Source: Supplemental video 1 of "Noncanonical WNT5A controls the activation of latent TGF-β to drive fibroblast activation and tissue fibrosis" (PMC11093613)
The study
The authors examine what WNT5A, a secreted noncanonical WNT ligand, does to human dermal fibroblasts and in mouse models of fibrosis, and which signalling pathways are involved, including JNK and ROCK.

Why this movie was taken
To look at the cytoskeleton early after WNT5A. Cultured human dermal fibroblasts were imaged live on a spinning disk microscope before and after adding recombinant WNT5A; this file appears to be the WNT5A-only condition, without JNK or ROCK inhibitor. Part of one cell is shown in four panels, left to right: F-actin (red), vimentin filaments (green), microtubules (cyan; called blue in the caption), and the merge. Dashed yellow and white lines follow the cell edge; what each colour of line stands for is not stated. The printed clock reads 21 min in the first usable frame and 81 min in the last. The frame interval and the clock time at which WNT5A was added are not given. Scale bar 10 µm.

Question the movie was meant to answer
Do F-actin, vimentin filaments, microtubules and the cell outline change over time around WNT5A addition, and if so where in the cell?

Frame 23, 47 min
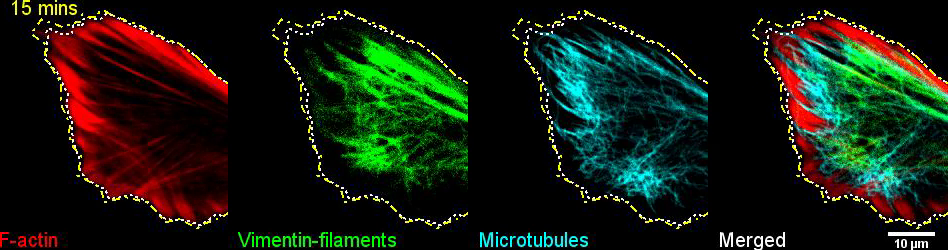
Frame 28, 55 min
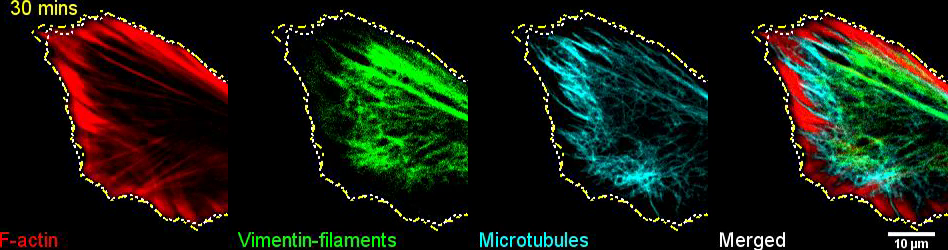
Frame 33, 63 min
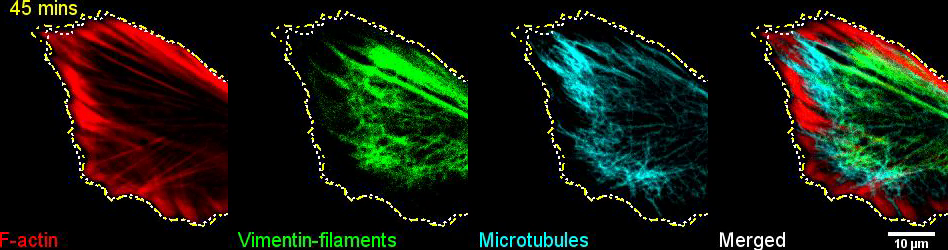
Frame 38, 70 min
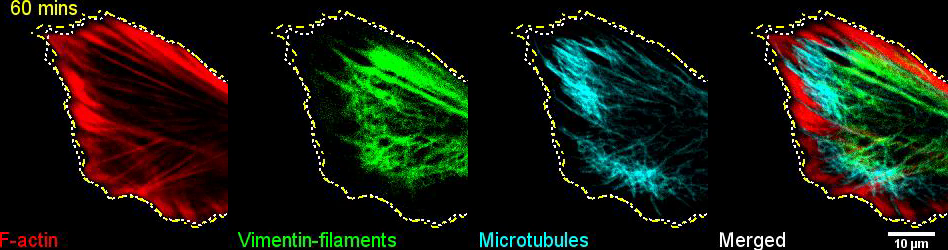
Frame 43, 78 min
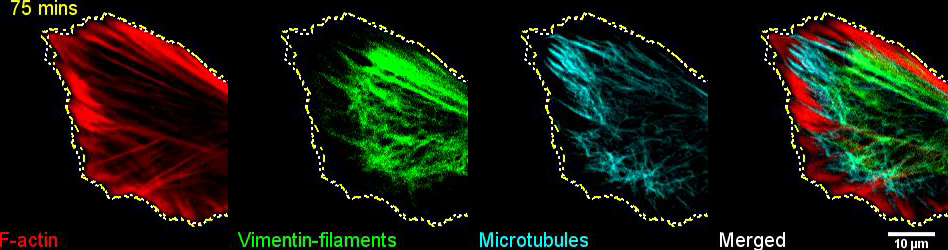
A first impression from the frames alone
The microtubule arc splits where a new actin strand forms. Seen: from about 45 to 60 min an F-actin strand extends inward from the lowest wedge and fibres fan in from the lower margin. At the same level the looped microtubule bridge, which had filled in by 39-48 min, empties by 54-60 min, while the clusters on either side keep their mass. Later thin filaments enter the gap without rebuilding it. Inference: the bundle may sweep or block microtubules, or local microtubule loss may release a RhoA activator such as GEF-H1 that promotes the bundle. The order of events would separate these and the 3 min sampling barely resolves it.

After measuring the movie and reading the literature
Microtubule gap opens beside an older actin cable
In one fibroblast a hole opens for a while in the microtubule band after the neighbouring actin cable is more than half grown, and it partly refills with the cable still there, but a slower early microtubule loss overlaps the start of the cable, so the movie cannot say what causes what.

What cannot be tested comes first: no movie here tests cause. There is no GEF-H1 or RhoA signal, sampling is 3 min, and the event is one gap beside one strand in one cell.

Microtubule loss can drive actin bundling through GEF-H1, and actin bundles can exclude microtubules. The first reader saw a microtubule band split where an actin strand formed.

The gap is seen. On the inner face of the lowest wedge, tubulin fell from 66-75 units at 30-42 min to 17 at 57 min, the strongest loss of 309 overlapping windows. The panel faded only 7% over 42-60 min, and the upper band brightened by about a quarter.

The strand is seen but began earlier than stated: half grown at 30 min, with its root starting near 9 min. Half of the late gap's fall came at 45-54 min in 9 of 9 shifted boxes, so that gap did not start the strand. The order is not clean, however. Tubulin in the same place had already dropped, below 80% of its start by 18 min in 5 of 9 boxes, overlapping strand onset. A feedback at that early stage is not excluded.

Does the strand clear the microtubules? By 81 min the core had returned to about 81% of its earlier normalised level (55% raw) with the strand at full strength, which disfavours lasting blockage there; the zone under the strand stayed fairly low. During the event local actin gain and tubulin loss did not oppose each other (r -0.035, p 0.31), but only a strength of 0.2 or more would have been reliably found. Across the cell 6 of 14 gap patches held more growing actin ridge than average. This gap was one of those enriched, 0.40 against 0.23, and longer intervals lean toward opposition. These run against my reading. I favour ordinary regrouping near a contractile wedge at about 50%, with a brief sweep at 25%.

It is seen as a pair in 0 of 2 other movies; opposition was significant in 0 of 4 intervals in video 2 and 2 of 4 in video 3.

Two cautions. SiR-tubulin is a taxane conjugate, and docetaxel activates RhoA. And the WNT5A cell of Fig 6A appears in the file named Supplemental video 3, which the text calls an inhibitor movie, so this movie's treatment is uncertain.

The paper reports actin gain with microtubule decline at the contracting front, and its bulk assays show actin changing before tubulin. Local microtubule withdrawal with actomyosin build-up is published. What is left is a single late, partly reversible gap: a modest case of a known kind.

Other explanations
1. The bundle sweeps or blocks microtubules (about 25%). For: strand half grown at 30 min, late fall half done at 45-54 min; the gap touches the strand's root and is enriched for growing ridges; the zone under the strand stays fairly low. Against: the core refills under a full-strength strand, which disfavours lasting blockage there; no pixelwise opposition during the event. A brief sweep stays open.

2. Local microtubule loss releases GEF-H1 and promotes the bundle (about 10%). For: known pathway, and the slow early tubulin loss at 6-18 min overlaps the start of the strand's root at 9 min, so the early order is unresolved. Against: the late, visible gap comes after the strand is half grown, so that gap cannot have started it. No GEF-H1 or RhoA readout exists here.

3. Dye, focus or fading (about 15%). SiR-tubulin at 1 uM was added an hour before imaging; it is a docetaxel conjugate (established knowledge), and docetaxel at 100 nM activates RhoA. The tubulin panel fades 38% over 0-81 min. A single plane lets microtubules leave focus. Against: one flank brightens while the core falls, and the core partly refills. The early loss is less secure than the late gap, because it is smaller after normalising and absent in some boxes.

Cause tests needed and not possible here: sub-30 s kymographs, ROCK inhibitor, GEF-H1 knockdown, taxol.

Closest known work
Nearest opened: PMC11217342. Opto-KANK1 in HT1080 cells: microtubule withdrawal from a focal adhesion coincides with local myosin-II and actin build-up, needing GEF-H1; also uses SiR-tubulin. Same: local withdrawal with actin build-up. Differs: induced, one adhesion, much faster, and withdrawal comes with the build-up; here the visible gap follows the strand's half growth. 
PMC11093613 (source, opened): actin up and microtubules down at one site, and bulk actin change before tubulin shortening (Suppl Fig 14). 
PMC13751295 (opened): taxanes release GEF-H1 and activate RhoA; bears on the dye. 
Abstracts only: PMC5358333, PMC7399486, PMC11519374 (GEF-H1 coupling or uncoupling), PMC9866147 (microtubules mutually exclusive of actin in macrophage ruffles). 
Left as new: one late, partly reversible gap beside a persisting strand, n = 1 cell. Searches for bundles blocking or sweeping microtubules found no closer case.

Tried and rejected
My first account gave the strand a clean 25 min lead; shifted boxes showed an early tubulin loss overlapping strand onset, so the order is now claimed only for the late gap. Fixed strand line: its fall after 60 min is a 3 px ridge shift; replaced by tracking. First overlay was 2 px off and gave no numbers. Increment cross-correlation, r -0.28 at 0 and -0.23 at +3 min, gives no direction. The opposition across WNT5A addition (r -0.32, p<0.001, frames 11 to 19) runs against my reading, but spans a break of unknown length and a possible focus change. Windowed tubulin ratio against actin ratio is weakly positive (rho 0.15, overlapping windows).

